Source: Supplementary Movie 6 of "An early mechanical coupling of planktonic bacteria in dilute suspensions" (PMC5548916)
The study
The authors use optical tweezers (a focused infrared laser that holds and moves a single cell) to probe the mechanical surroundings of bacteria in dilute liquid cultures of several species, and ask whether the cells move independently of each other.

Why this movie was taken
It is one of a series with the same test in different species. This one shows Pseudomonas stutzeri JM300, grown in LB at 28 °C to OD650 = 0.5, kept at 4 °C before recording and filmed at room temperature. Sodium azide was added to stop the cells swimming. One bacterium is held in the trap and moved by hand at different speeds and in different directions. Single panel, greyscale, inverted microscope; no fluorescent marker is mentioned. The position of the trap is shown in the movie; the red cross is presumably that mark. The paper does not identify the individual dark spots. Recorded at about 50 frames per second; no clock is printed and playback speed is not stated. Scale bar 10 µm.

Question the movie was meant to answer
When one bacterium is moved by the trap, what do the other bacteria in the field do, and does this depend on their distance from it?

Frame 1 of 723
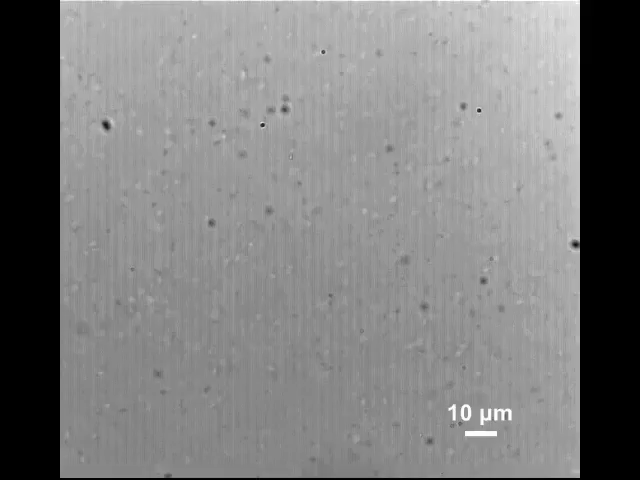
Pseudomonas stutzeri is a rod-shaped bacterium that normally swims with a polar flagellum, whose motor is driven by ions flowing back across the membrane. Azide blocks terminal respiration and so starves that motor of energy; any cell movement should now come from Brownian motion, fluid drift or an outside pull. The cells were taken at OD 0.5, dilute enough that the liquid is usually treated as plain medium holding independent cells. Yet bacteria in other cultures shed polysaccharide and DNA, and bear pili, any of which could link cells through material invisible in transmitted light.

Dragging one trapped cell tests this. In plain fluid, neighbours should feel only a weak flow that fades with distance; a connecting network could tow cells much farther away, and an elastic one could pull them back afterwards.

At this starting point the probable cells are the many faint, micrometre-sized specks, bright or dark according to their depth and spread over the whole field with no visible material between them. The few sharp or strongly dark spots are not cells: they recur in the same arrangement in a sister movie of another species, so they are dirt in the optics. No trap mark is visible yet, so the held cell cannot be identified, and one still frame cannot show whether swimming has stopped or whether cells are coupled.

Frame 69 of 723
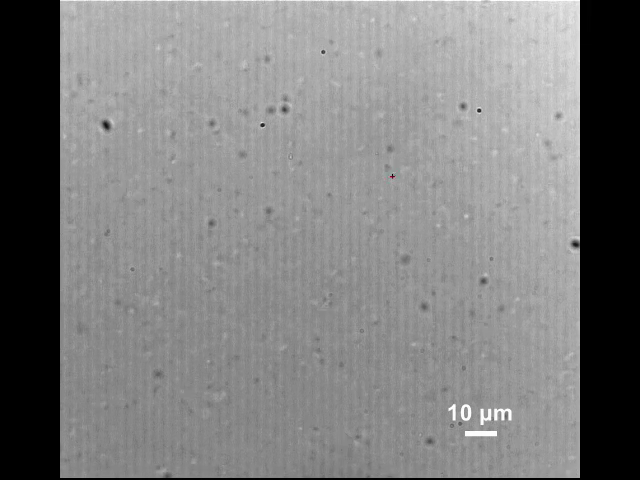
The bacteria jostle in place and do not swim: the faint specks step by a median of only about 0.3 µm between successive images (0.1 s if playback is at recording rate), in random directions and with no shared drift. Swimming cells would be expected to jump several micrometres, so azide appears to have stopped the motors of the cells that can be followed, leaving Brownian motion. Their spread is about twice what I would expect for a micrometre-sized cell in water, so the clock may run somewhat fast, or the tracking adds noise.

The sharp dark spots and the larger blurred ones keep exactly the same places because they are dirt in the optics; their stillness says nothing about the bacteria.

The trap mark has now appeared, but no clear body lies under it yet, so a capture cannot be confirmed. The specks around it show no pull toward it. This is the resting baseline: coupling is still untested, and any common motion seen later can be compared with this lack of drift.

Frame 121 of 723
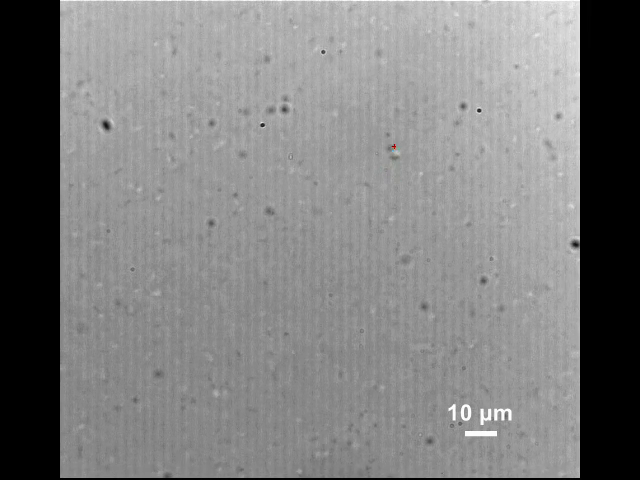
The trapped body has just been pulled through the medium for the first time, and its near neighbours go with it. From about frame 95 a bright, dark-edged body, probably the captured bacterium, becomes clear beneath the stationary mark. Between frames 112 and 121 the mark jumps about 9 µm and the body follows by about 6 µm, averaging roughly 50 µm/s if playback is at recording rate. In water, drag at that speed would be only about half a piconewton, which a trap normally overcomes.

The body trails the mark by 2–3 µm. That is large for a cell held against water drag alone, so it could mean extra resistance, a cell slipping in the trap, or simply a mark that updates ahead of the beam.

Some specks 10–15 µm from the held cell shift about 1–2 µm the same way, although another at similar distance moves only about 0.3 µm. Specks 20–35 µm away shift only a few tenths of a micrometre, and those beyond 60 µm stay put. Plain flow round a micrometre-sized cell should carry a neighbour at 15 µm about 0.3–0.4 µm, so the first stroke already hints at coupling that fades with distance.

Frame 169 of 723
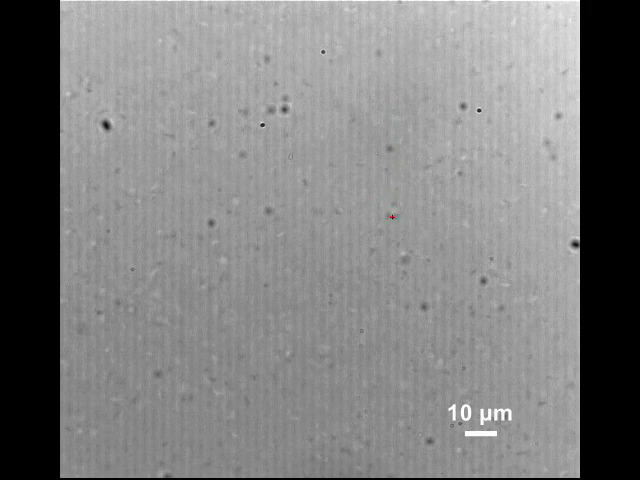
The trapped bacterium is taken through a full reversal, and its neighbours reverse with it. The cell is carried on about 9 µm along its first line and parked, then driven back some 30 µm, slowly at first and then at about 60 µm/s or more if playback is at recording rate.

The body trails the mark by about 2–3 µm during fast travel, changes sides when the direction reverses, and lies almost on the mark while parked. The lag therefore comes with motion and is not a fixed offset, but viscous or network resistance and a delay between beam and display would look alike.

Specks in a shell within about 20 µm move the way the cell goes on both strokes, by roughly 12% of its travel; those at 20–30 µm by about 8%, and those at 30–42 µm by about 5%. One that starts 24 µm behind the cell follows the return by about 4 µm. Steady drift cannot reverse on cue. The dark spot that the body passes within about 2 µm is dirt in the optics, so its stillness does not argue against coupling.

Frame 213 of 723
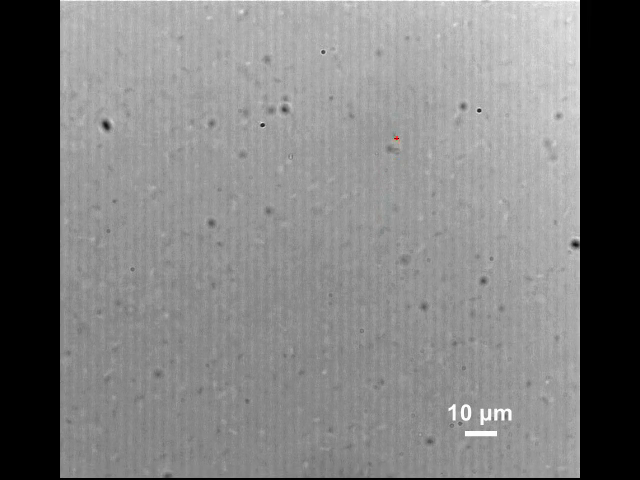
The trapped bacterium is taken through a second reversal and its neighbours turn round again with it. The cell goes about 3–5 µm further, turns, and then retraces about 26 µm of its path, speeding up to roughly 60 µm/s if playback is at recording rate.

At the slow turn it sits almost on the mark, with no obvious residual pull from an elastic tether, though a stiff trap could hide one. On the return it trails by about 2–3 µm, changing little with speed; a fixed display delay or water drag should give a lag proportional to speed, but these averages are coarse.

Specks that can be followed through the turn at first 10–22 µm away hold still while the cell pauses, then move 4–5.6 µm the way the cell goes as it travels 28 µm. Typical shares are about 17% of the cell's travel within 20 µm, 10% at 20–30 µm and 5% at 30–42 µm. Plain flow round a cell of this size should give roughly a third of that. Coupling beyond the held cell is therefore present and weakens with distance.

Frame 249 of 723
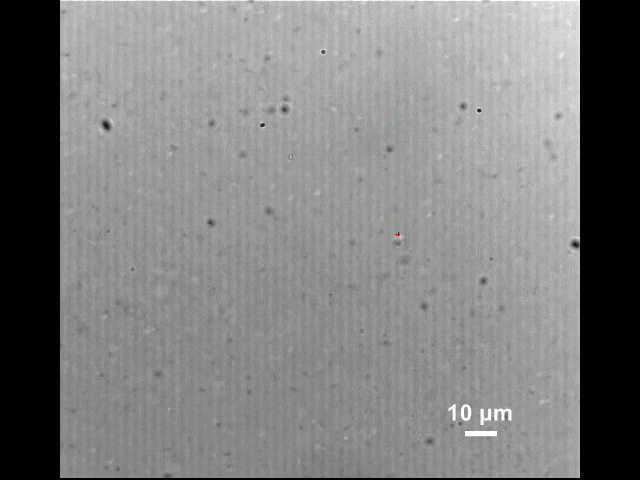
The trapped bacterium turns a third time and is swept back at the highest speed so far, without being lost. It sits almost on the mark from frame 219 to 225, then accelerates: the body covers about 12 µm and then nearly 20 µm in two successive image steps, the last close to 200 µm/s if playback is at recording rate. The whole scene also changes unusually much across that last step, so some time may be missing there and the speed is uncertain. At 200 µm/s, water drag on a micrometre-sized cell would be about 2 pN, within a typical trap's strength.

At frame 249 the body lies slightly beyond the mark, so the trap has probably already reversed, or the mark runs out of step with the beam; the offset is a poor measure of network resistance.

During the pause the free specks can be matched one to one and step only about 0.3 µm, as thermal motion would give; no swimming or background flow is needed. When the cell goes, they follow: in the largest step, specks 20–35 µm away move about 1.2 µm and those at 35–55 µm about 0.6 µm, so the neighbours follow again and less with distance.

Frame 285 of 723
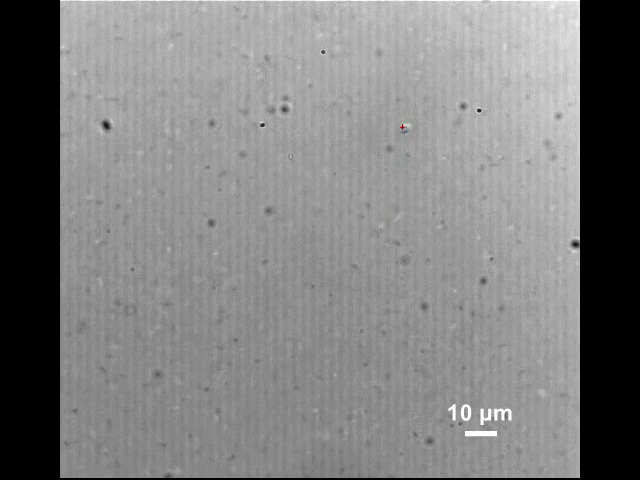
The trapped bacterium makes a long steady run, about 33 µm straight back, and neighbours over tens of micrometres move with it. The mark travels at roughly 55–70 µm/s, if playback is at recording rate, then slows to a stop. This direction supports the trap having already reversed at frame 249, so the body was trailing there, not overshooting.

The body's lag grows to about 3–4 µm, then falls below 1 µm by frame 279. A cell 4 µm outside a focused beam should escape, so the mark probably runs ahead of the real trap; the lag cannot measure network resistance.

Two specks that start about 21 µm away each shift about 6 µm the same way. Typical shares are about 23% of the cell's travel within 20 µm, 15% at 20–30 µm, and 7% at 30–60 µm. Plain flow round a micrometre-sized cell should carry a speck at 20–30 µm only about 1 µm. When the cell stops, neighbours stop too, within about 0.2 µm, and do not spring back. With the trap still holding the cell, an elastic gel would have no reason to relax, so this does not rule one out.

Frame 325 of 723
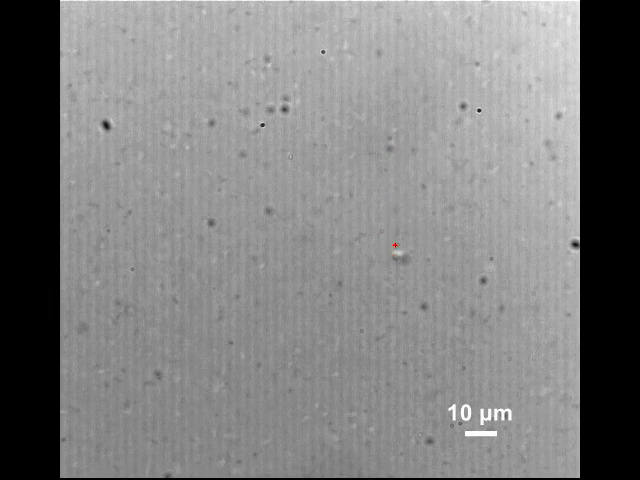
The trapped bacterium is dragged some 40 µm away, and its surroundings are drawn along. Parked until about frame 292, the cell reaches about 80 µm/s, with the mark near 100 µm/s, if playback is at recording rate.

A speck that starts 15 µm from the cell moves about 7 µm while the cell goes 28 µm; two others, first about 18 and 23 µm away, move 4–5 µm, mostly early, while the cell is still near. Their motion dies away as the cell leaves them behind, which fits a pull that depends on distance. Farther specks, at 42–60 µm, move only about 4% of the cell's travel. A neighbour first 20 µm to one side hardly follows (about 1 µm), perhaps because it lies at another depth. Plain flow should give about 1 µm at 20–30 µm, so most neighbours move several times more than expected for a lone micrometre-sized cell, though a bulkier dragged load would carry more fluid.

The body trails the mark by 3–4 µm throughout. By frame 325 the mark has turned back while the body remains near its farthest point, supporting a mark that runs ahead of the real trap.

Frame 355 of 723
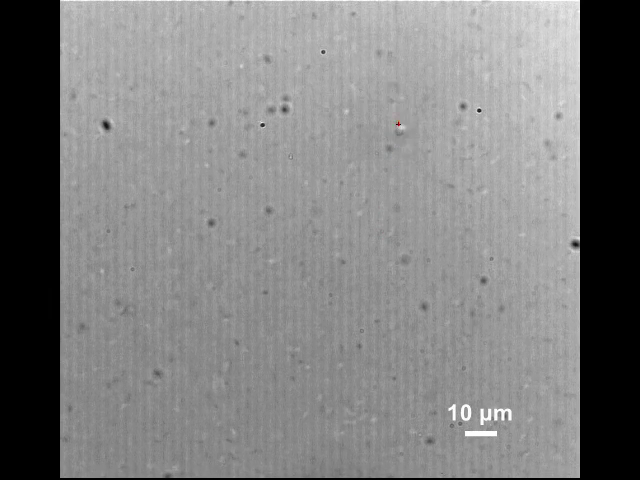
The trapped bacterium is drawn back about 39 µm, and the neighbours that followed the previous stroke now return with it. The cell slows from roughly 80 to 45 µm/s if playback is at recording rate, and its lag behind the mark eases from about 3 to 2 µm.

Three specks that start 20–22 µm from the held cell each move about 7 µm the same way. Another, first about 36 µm ahead, is driven about 6 µm onward as the cell closes on it. Across the field, specks at 20–30 µm move about 14% of the cell's travel, those at 30–42 µm about 6% and those at 42–60 µm about 4%. Plain flow round a micrometre-sized cell should give about 1 µm at 20–30 µm, so an invisible, polymer-like medium, or a cell dragging a bulkier load than itself, is plausible.

Specks beyond 60 µm show only about 1 µm of shift, spread over the stroke and hard to see for any one cell; uniform drift would move them as much as the near ones. The blurred body left at the turn is optical dirt.

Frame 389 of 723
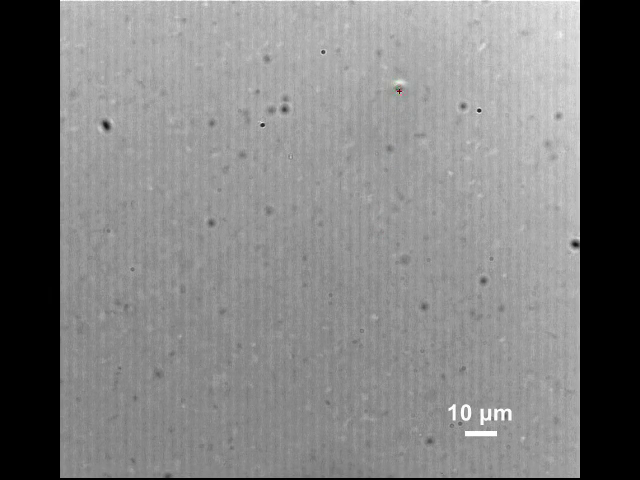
The trapped bacterium slows to a turn, and neighbours as far as 40 µm creep after it. The cell advances about 14 µm, with the mark peaking near 35 µm/s and then easing to about 10 µm/s if playback is at recording rate. Its lag shrinks to almost nothing by frame 383. At frame 389 the mark has stepped back about 2 µm while the cell remains ahead, consistent with the mark leading the real trap. The cell's brighter image probably means it has shifted in depth.

A faint speck some 43 µm behind starts moving as soon as the cell does, shifts about 3 µm the same way by frame 369, and then holds; another, 33 µm away, moves about 6 µm. Plain flow should give only about 0.2–0.3 µm at such distances. Typical shares are larger in this slow phase than on the fast strokes: about 28% within 20 µm and 17% at 20–42 µm. Material still giving way after the previous long stroke could add such creep, but slow local drift in the same direction cannot be excluded. When the cell stops, neighbours do not recoil.

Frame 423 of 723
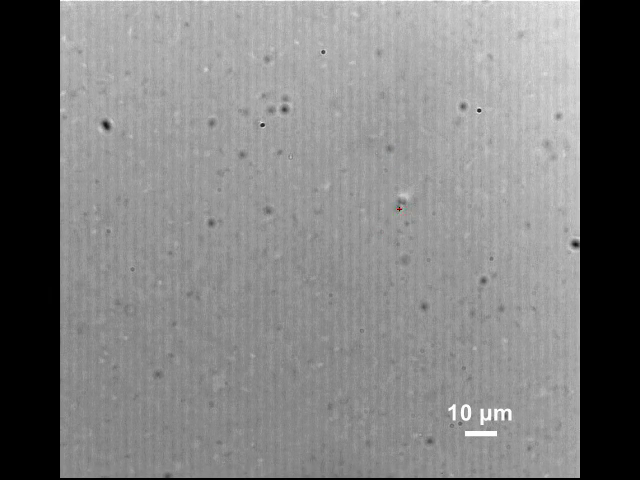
The trapped bacterium is taken through another reversal and drawn back about 35 µm, at first roughly 50 µm/s and then about 80 µm/s if playback is at recording rate, and its neighbours turn with it. It stays captured, and its dark part trails the mark fairly steadily, with no sign of resistance building as the stroke lengthens.

A speck first about 36 µm ahead starts moving with the cell and is carried about 9 µm onward while the cell travels 26 µm and closes to within 20 µm. Others first 14–18 µm away move 7–8 µm. Typical shares are about 21% of the cell's travel within 20 µm and 8–9% at 20–42 µm, against about 5% and 2–3% expected from plain flow round a micrometre-sized cell.

Not all neighbours follow equally: one 16 µm behind moves only 1.5 µm while the cell goes 20 µm, and one first 28 µm away about 2 µm in 26. Specks in line with the pull should move more than those to the side in any incompressible medium, and depth also matters, so uneven response need not mean patchy links.

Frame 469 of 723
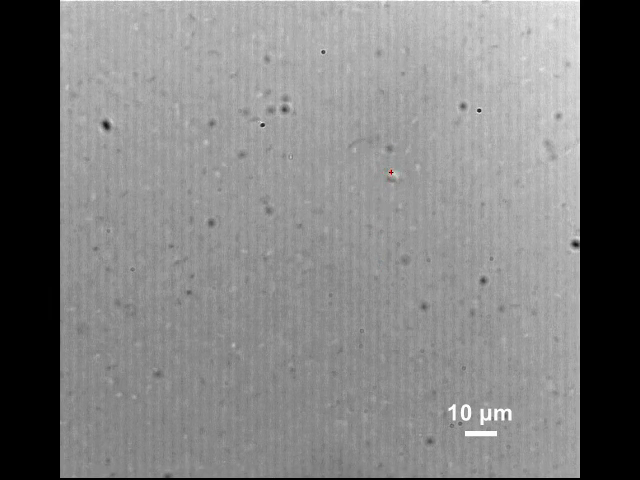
The trapped bacterium reverses and its neighbours move in step with it. It advances about 25 µm, slowing into the turn, then is driven back some 32 µm, fastest at about 100 µm/s if playback is at recording rate.

One bright speck, probably an out-of-focus cell, can be followed throughout. Starting about 18 µm away, it moves some 4–5 µm the same way, reverses after frame 446, and returns about 15 µm, nearly half the held cell's distance, as the cell catches up to within about 8 µm. Of 19 specks within 45 µm that can be traced across this turn, 17 go forward and then back with the cell. Plain flow should give the bright speck only a few micrometres, the trap's own pull reaches roughly a micrometre, and steady drift would not reverse on cue.

On the return the bright speck lies ahead and is driven onward. A single taut thread could not push it; displaced fluid can, and so could a soft matrix carried with the cell. The size of the push favours something bulkier than one bare cell. A thin curved dark streak near the held cell at the end could be a strand or a row of bacteria.

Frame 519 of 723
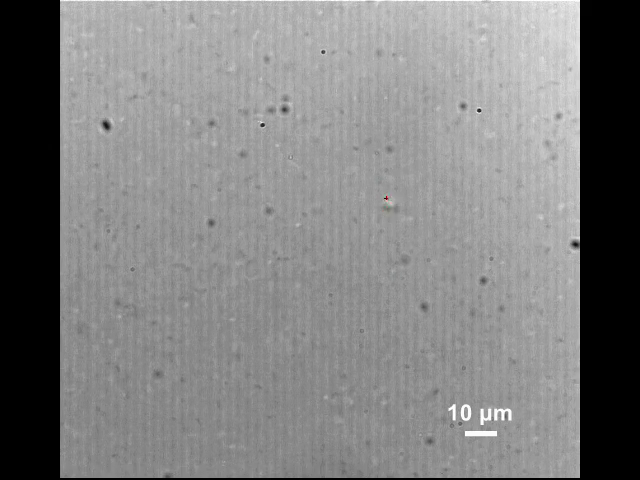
The trapped bacterium is now shaken to and fro rather than swept, and its surroundings rock with it. It is driven out about 11 µm, back about 9 µm and out again about 10 µm, at up to about 70–95 µm/s if playback is at recording rate, and never escapes. The mark leads it by 4–5 µm on the outward strokes and has already turned back at frame 519.

About 13 µm away, the curved streak resolves into a few dark specks that shift outward with the first stroke, partly return by frames 499–505, and shift out again by 515. Several cells in a row, moved reversibly, fit this better than one motion-blurred bacterium, though focus changes alter how they look.

The same rocking is shared: specks at 6–20 µm move about 1 µm or more per large step, always the way the cell goes, those at 20–35 µm roughly 10% of its travel, and those at 35–55 µm about 4%. The 1 µm rocking of a speck 30 µm away is therefore a real response, small because it is distant. Beyond 60 µm the rocking is too small to see in single specks.

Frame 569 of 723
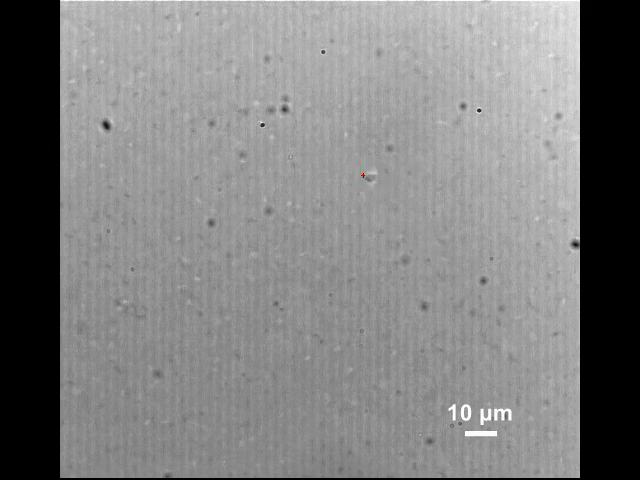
The trapped bacterium finishes its shaking, rests, then is pulled in a new direction, and its neighbours copy each move. It goes back about 12 µm, out about 9 µm and back 6 µm, rests from about frame 545 to 555, and then moves sideways about 7 µm by 569, at up to about 50 µm/s if playback is at recording rate, trailing the mark by 2–3 µm.

Specks 20–35 µm away rock in the same sense on each stroke, by roughly 0.6 µm against cell steps of 6–10 µm. A speck about 10 µm away goes back about 3 µm, returns by about 3 µm and goes back again by more than 2 µm. During the rest all of them hold within about 0.1–0.2 µm on average, with no recoil, so residual swimming or flow is weak here.

When the pull turns sideways the neighbours' motion turns too: those nearest shift about 0.5–0.7 µm per step and those at 20–35 µm about 0.2–0.4 µm along the new direction. A response that changes direction with the held cell is strong evidence that its motion drives the neighbours.

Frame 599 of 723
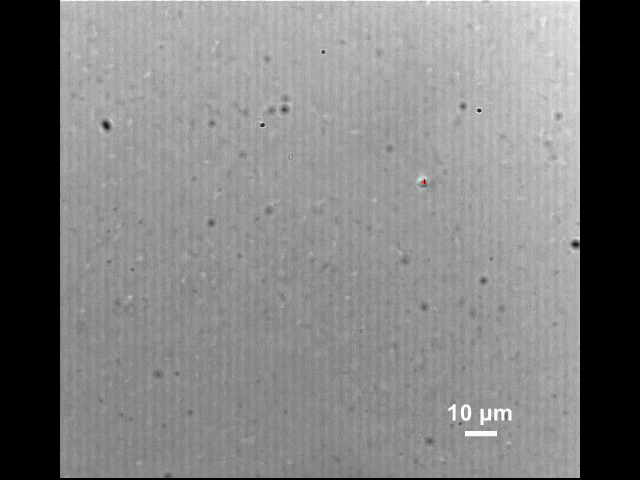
The trapped bacterium finishes its sideways move, pauses, then is carried back past its starting point, still held. It first travels about another 8 µm, rests almost under the mark at frames 579–588, appears about 21 µm back at frame 589, then adds about 3 µm by 599.

Each image is held for five frames throughout the movie, so short freezes are not real halts. Between frames 585 and 589 the whole scene changes more than at any other step, far more than ordinary strokes cause. Some recording time has probably been cut there, so the 21 µm return has no reliable speed.

On the sideways pull, one neighbour 14 µm away ends about 3.7 µm along with the cell, and specks at 20–30 µm move about 0.1 µm for each 1–2 µm the cell travels. During the rest they hold still within about 0.1 µm on average. Across the cut, the few specks that can be matched shift about 1 µm the way the cell went, but uncertain identity and missing time make that step weak evidence on its own.

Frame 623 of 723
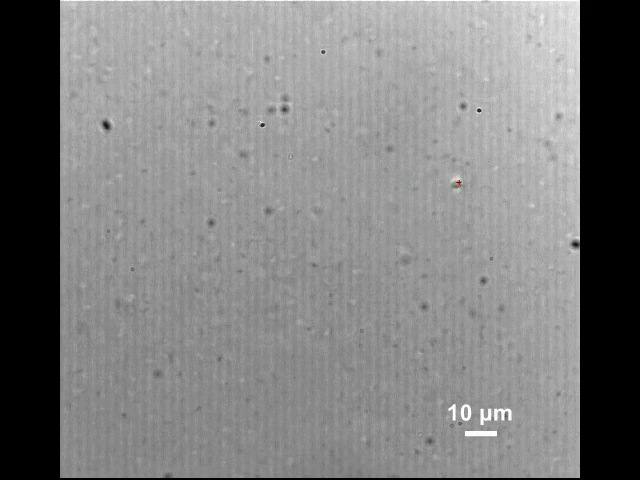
The trapped bacterium is carried steadily about 10–11 µm sideways, still held, and several neighbours follow. It gains 2.3–2.9 µm per distinct image (about 25–30 µm/s if playback is at recording rate) and trails the mark by only about 1 µm, so it shows no sign of growing resistance. The apparent halts are repeated images.

The response fades with distance. Two dark specks 7–11 µm away move nearly 3 µm in the same sense while the cell makes about 8 µm from frame 609 to 619; others first 19–22 µm away go 2–3.4 µm with it, and those 25–26 µm away only 0–0.9 µm. At 35–55 µm the shift is about 0.1–0.3 µm per image. A bright speck that stays almost still 26 µm away shows that the following is not rigid or uniform; depth, or position relative to the line of pull, could explain that as well as slack links.

The dark specks close to the cell by frame 619 are thus moving with it. Where they came from cannot be traced, so bacteria drawn into focus by the cell's passage remain a guess.

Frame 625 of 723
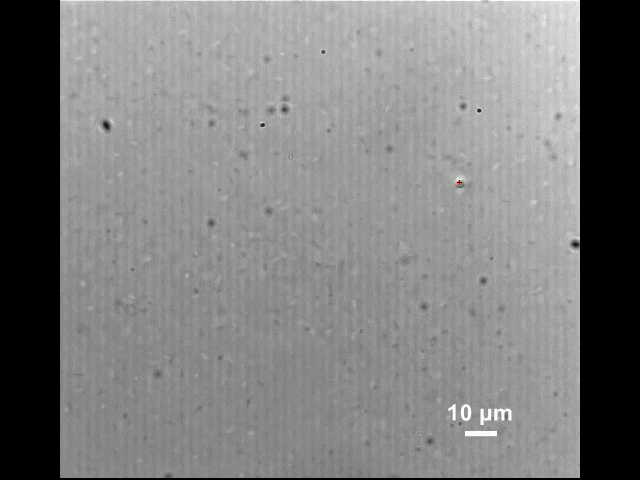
The trapped bacterium ends its sideways run by settling under the trap mark. The mark barely advances (about 0.2 µm) while the cell moves roughly 1 µm the same way, so its trailing offset nearly vanishes. As in earlier pauses, the lag belongs to motion. There is no visible residual pull, so any elastic load left on the cell is too small to see against a stiff trap.

This interval contains a single new image, and the scene changes more than such a small movement should cause, so some time has probably been skipped here. The specks that can still be matched shift about 0.2–0.5 µm on average the way the cell moved, the nearest most; two within about 10 µm go roughly 1 µm, partly off line. That agrees in direction with the earlier strokes, but fewer specks match than usual and thermal motion over the missing time could account for much of it. The step is too small and too uncertain to test coupling at a distance.

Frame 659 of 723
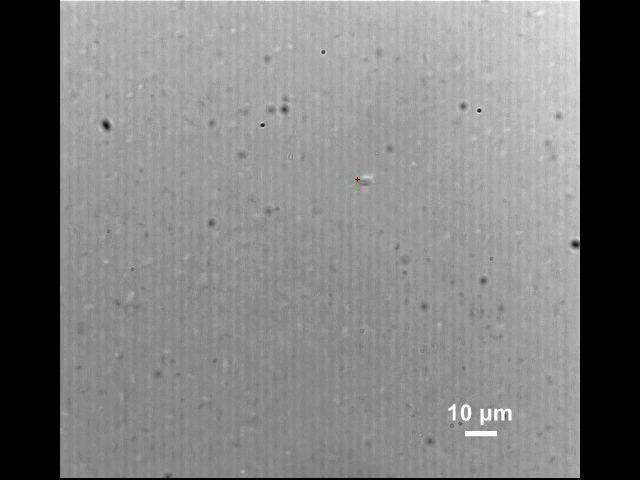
The trapped bacterium reverses and is pulled about 29 µm back along its sideways path, accelerating without escaping, and its neighbours go back with it. It covers about 9 µm up to frame 642, then roughly 20 µm more by frame 659. The lag behind the mark stays at about 1.5–3.5 µm, with no steady rise that would suggest a tightening tether. The cell looks compact at the turn and more drawn out along its path at the end; probably the rod, usually upright in a trap, tilts under drag, or motion blurs it.

A speck first about 13 µm away is carried about 6–7 µm the same way, and one first 24 µm away about 3 µm, mostly before the cell has left it far behind. Typical shares are about 24% of the cell's travel within 20 µm, 13% at 20–30 µm, 9% at 30–42 µm and 3% at 42–60 µm, much as on the lengthwise strokes. The response therefore follows the direction of the pull, whichever it is. A single speck some 43 µm ahead is a poor test, because its expected shift of 1–2 µm is little more than its thermal wandering.

